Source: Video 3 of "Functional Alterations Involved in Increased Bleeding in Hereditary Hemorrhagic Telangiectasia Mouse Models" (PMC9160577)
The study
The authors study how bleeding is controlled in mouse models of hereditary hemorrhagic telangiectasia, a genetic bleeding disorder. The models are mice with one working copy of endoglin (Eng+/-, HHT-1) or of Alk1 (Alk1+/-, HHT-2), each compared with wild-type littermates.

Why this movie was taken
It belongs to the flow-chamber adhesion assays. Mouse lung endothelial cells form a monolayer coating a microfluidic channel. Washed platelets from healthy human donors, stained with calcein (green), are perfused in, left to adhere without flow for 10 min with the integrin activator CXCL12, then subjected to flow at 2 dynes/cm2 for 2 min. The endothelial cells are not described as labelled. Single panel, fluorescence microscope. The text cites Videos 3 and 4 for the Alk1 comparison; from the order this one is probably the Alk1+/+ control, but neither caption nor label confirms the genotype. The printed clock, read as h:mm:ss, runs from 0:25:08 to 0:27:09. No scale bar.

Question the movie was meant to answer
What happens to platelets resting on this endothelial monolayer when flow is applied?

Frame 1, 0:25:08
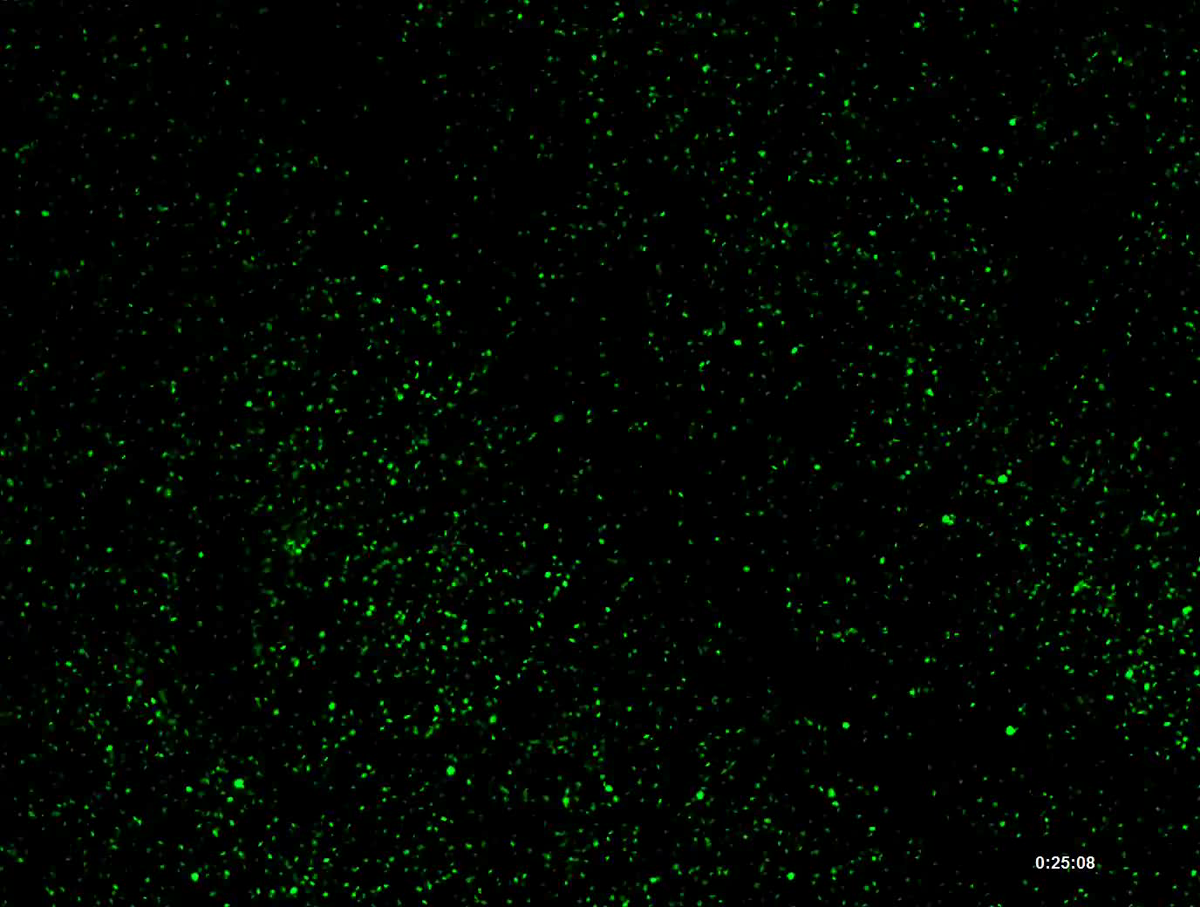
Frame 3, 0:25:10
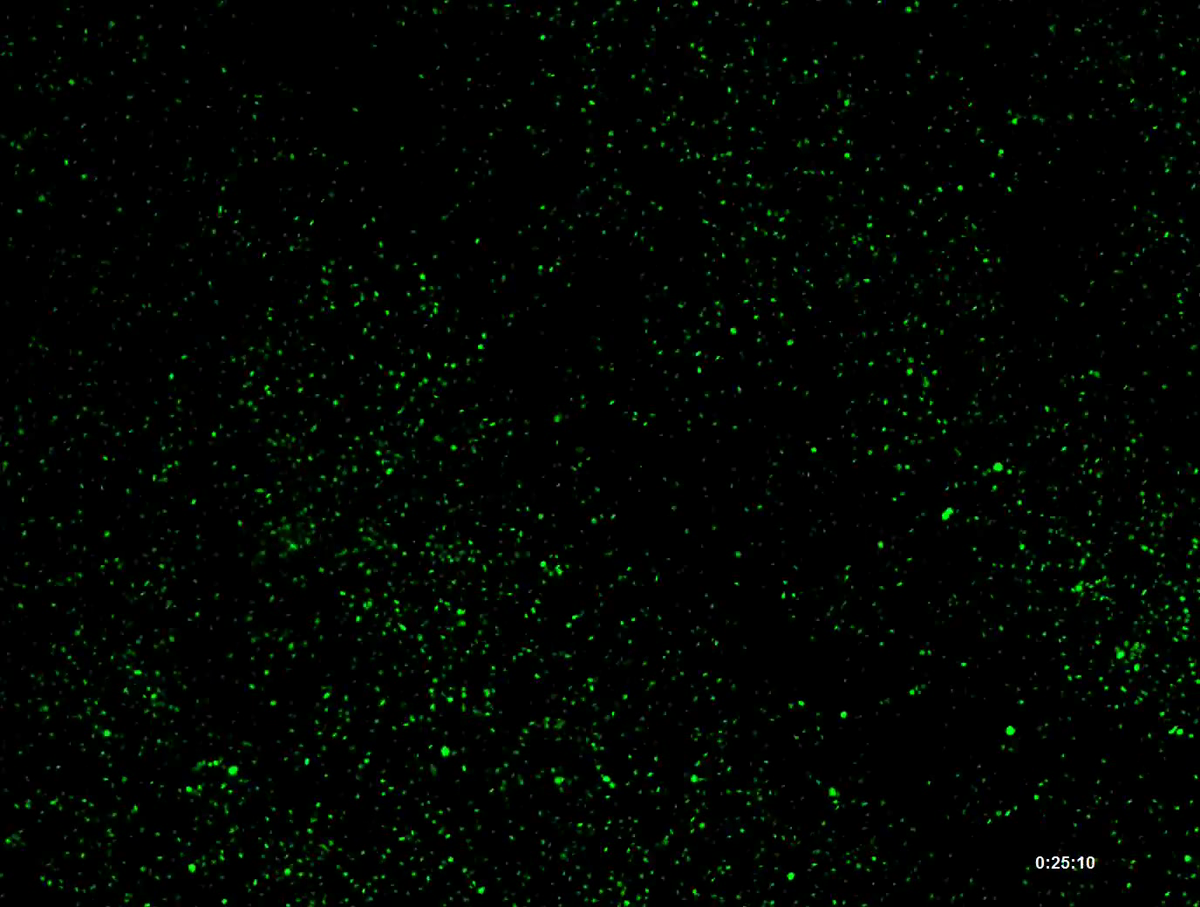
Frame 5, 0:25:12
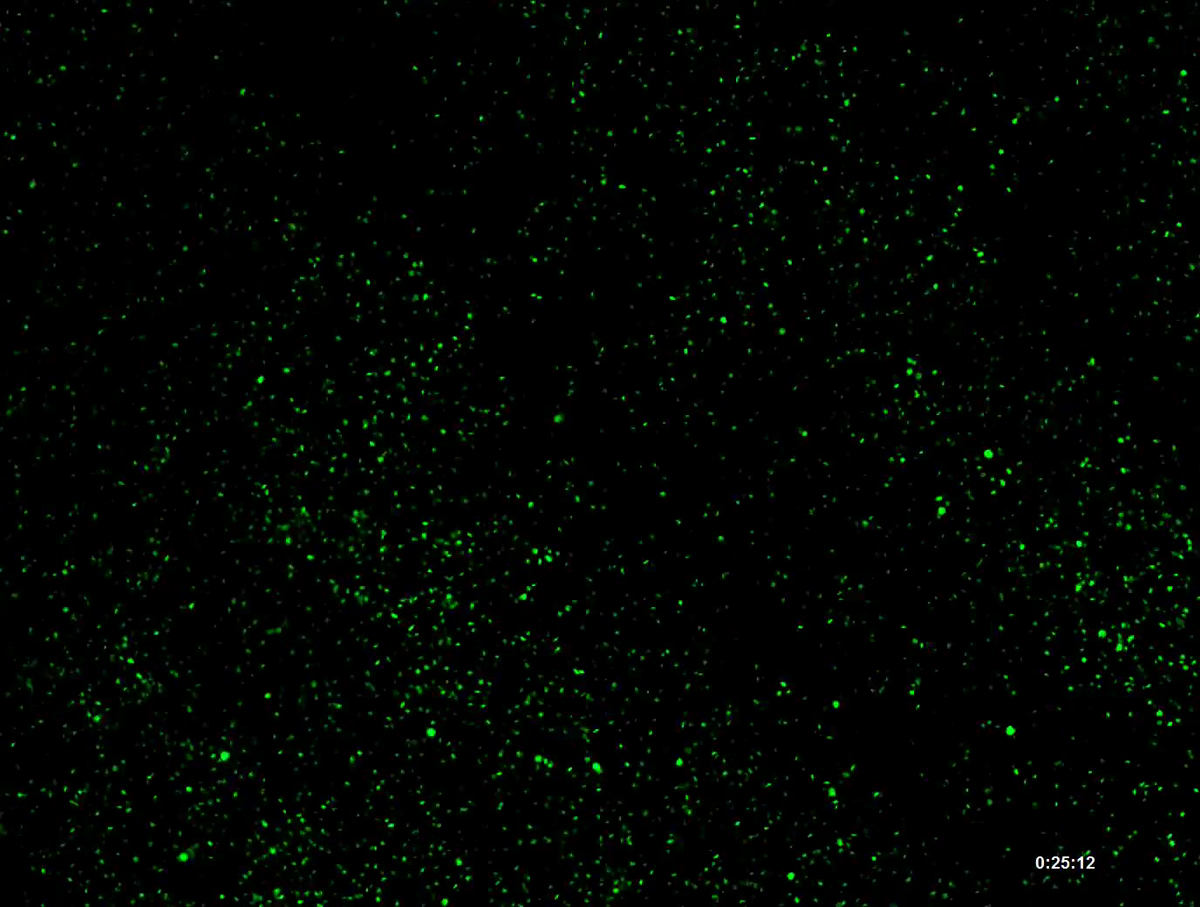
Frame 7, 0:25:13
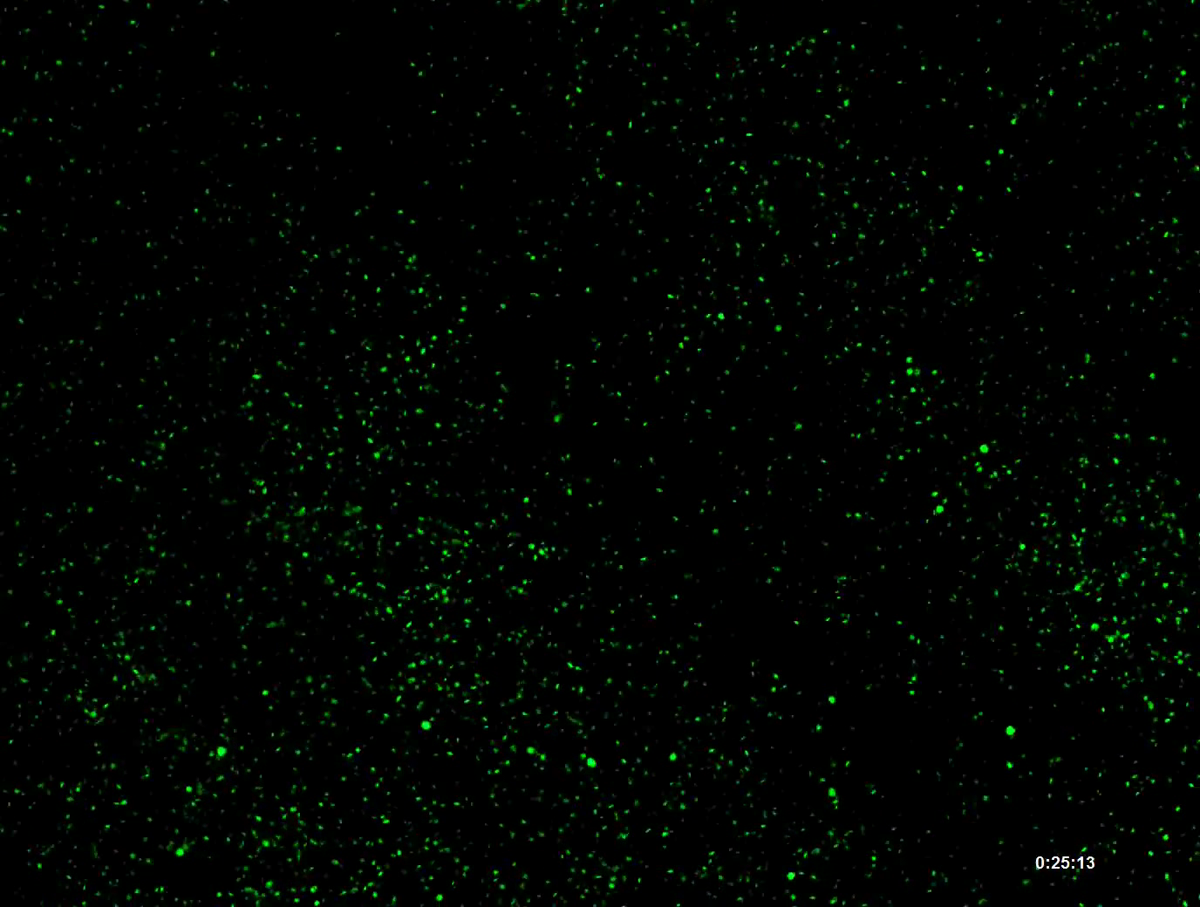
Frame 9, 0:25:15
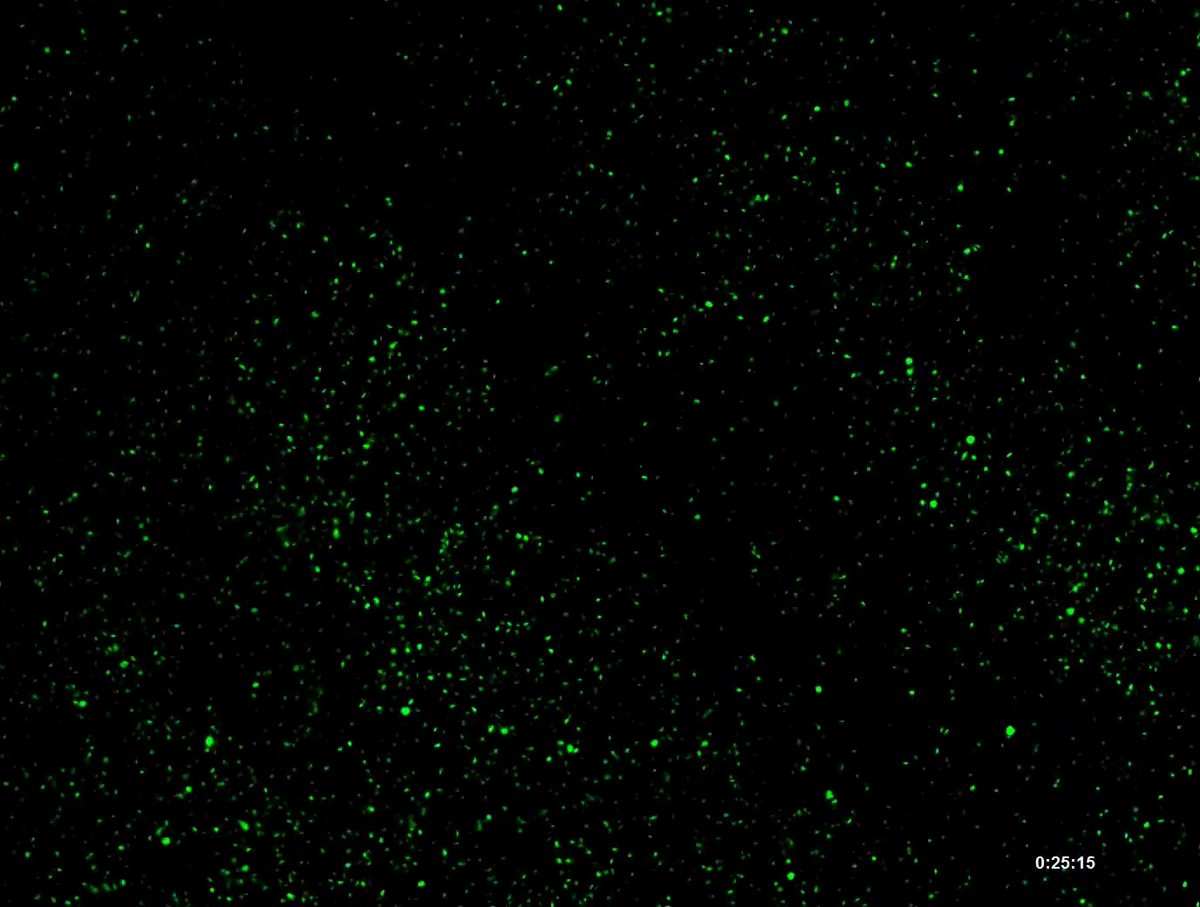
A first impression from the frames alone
One protruding body holds about a dozen platelets through the whole run. Seen: a tight group is already recognisable at this site before flow, is isolated when the field clears at 0:25:16, and keeps almost the same arrangement to the end. Streamlines bend around it. The platelets remain discrete points in a rosette rather than fusing. Inference: it was decorated during the static ten minutes and is far stickier than the surrounding sheet, probably a rounded, activated or dying endothelial cell exposing phosphatidylserine, von Willebrand factor or P-selectin. A raised object should feel more drag than the flat sheet, so retention here implies strong or numerous bonds. Rare damaged cells could therefore supply a notable share of the retained count.

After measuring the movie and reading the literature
One raised spot keeps about nine platelets
On a sheet of mouse lung endothelial cells, one small raised spot (one of three flow-bending objects seen, in one of four movies) kept about eight human platelets through two minutes of flow, though roughly half of the group changed in the first half minute; what the spot is was not tested.

What cannot be tested comes first. Nothing in the deposited data identifies the object, its height, or whether a cell there is dying. Cause and mechanism are inference, and the count is one rosette, in one of four movies.

When flow starts, nearly all platelets on this sheet are swept off, but one compact group stays at the same spot to the end. I resolve eight or nine platelets at first and six to eight later, not a dozen. In frames 49-53 nine lie within a 26-pixel circle, where 500 random placements never exceed seven; in frames 70-75 the excess is weaker (eight, random maximum nine), and late streaks spoil the test. The incoming suspension splits round the spot, so something there stands up into the flow.

The unchanged arrangement is true only of the later part. From frame 43 correlation with frame 50 stays at 0.82 or more, and seven of eight spots last to the end, against 84 of 206 elsewhere, a figure lowered by streak noise. Between clearing and frame 49 correlation is about 0.5; five of nine spots match, where about two would by chance, and a clump is lost. Before flow the group is not recognisable as the later one. Most platelets are drifting, and members already fixed were 2 of 7, like retained platelets elsewhere, 54 of 175. The site was bright before flow, so some decoration is possible.

Of three flow-bending objects seen, one carries a rosette; the other in this movie has one or two platelets and the one in Video 4 is nearly bare with five platelets beside it. Height alone therefore does not seem to explain retention, but heights were not measured. The rosette is 4-6% of retained spots: a modest share.

Supplementary Fig. S3C gives the transmitted-light view the first reader asked for. By eye its lower panels are this field, making it probably Alk1+/-, with Video 4 as Alk1+/+. At the rosette it shows a soft green blob, no refractile round cell, at low resolution. A settled platelet clump or debris remains possible.

The paper reports total fluorescence and that some platelets withstand drag. Platelets favouring single stressed endothelial cells is published (PMC11025363), where laser-killed cells had no CD62P-positive platelets. What remains is one unlabelled example, and a reason to check the genotypes of Videos 3 and 4.

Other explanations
1. Platelet micro-aggregate or debris with platelets attached, settled on the sheet (about 20%). For: CXCL12-treated platelets, compact group, one side pulls away, soft blob without cell outline in phase. Against: separate spots round a dim centre; the flow bends wider than the platelets.
2. Mechanical trapping: a bump intercepts settling or flowing platelets and shelters some (about 15%). For: partial replacement of members after the suspension front arrives. Against: 2 of 3 flow-bending objects are nearly bare.
3. Gap in the monolayer exposing matrix (under 5%). Against: a gap would not split streamlines.
4. Chance clustering: unlikely from f49-53 (9 against a random maximum of 7) but not excluded by f70-75 alone (8 against a maximum of 9).
5. Compression, saturation or drift artefact: does not explain a group at fixed pixels for about 100 frames, but limits counts in f19-31 and f39-40.

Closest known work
Nearest, passages read: PMC11025363. Platelets perfused over an endothelial layer bind preferentially near single stressed endothelial cells and disrupted junctions. Same: cell-scale patchiness under flow. Differs: super-resolution after fixation, about 1-2 activated platelets per cell, and no CD62P-positive platelets beside laser-killed cells. What is left as new: one live example of a raised, unidentified object holding 8-9 platelets and losing or swapping some at flow onset.
PMC5843676 (passages read): same flow protocol on human endothelial monolayers and endoglin coatings; endoglin gives resistance to detachment, residual binding is put down to other molecules including spontaneously released von Willebrand factor. Differs: bulk counts; nothing on raised bodies in the passages read.
PMC11763200 (abstract only): platelets accumulate on apoptotic endothelial cells in plaque rupture; different setting.
PMC5297472 and PMC12155310 (abstracts only): platelet rosettes round white cells in blood samples, a look-alike.

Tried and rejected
Spot counting during bright streaks (f13-15: 1642 'spots') and at low thresholds: streak texture is counted, so not used. Pre-flow registration: sampled images hardly correlate (r 0.02-0.07), so members cannot be followed before flow. Tracking for flow direction: few movers, many unsteady. Numerical registration to S3: figures are not readable from scripts. A dying cell was looked for in the S3 phase overlay and not seen, at poor resolution. Rarity per genotype: only one movie per condition, so not testable.

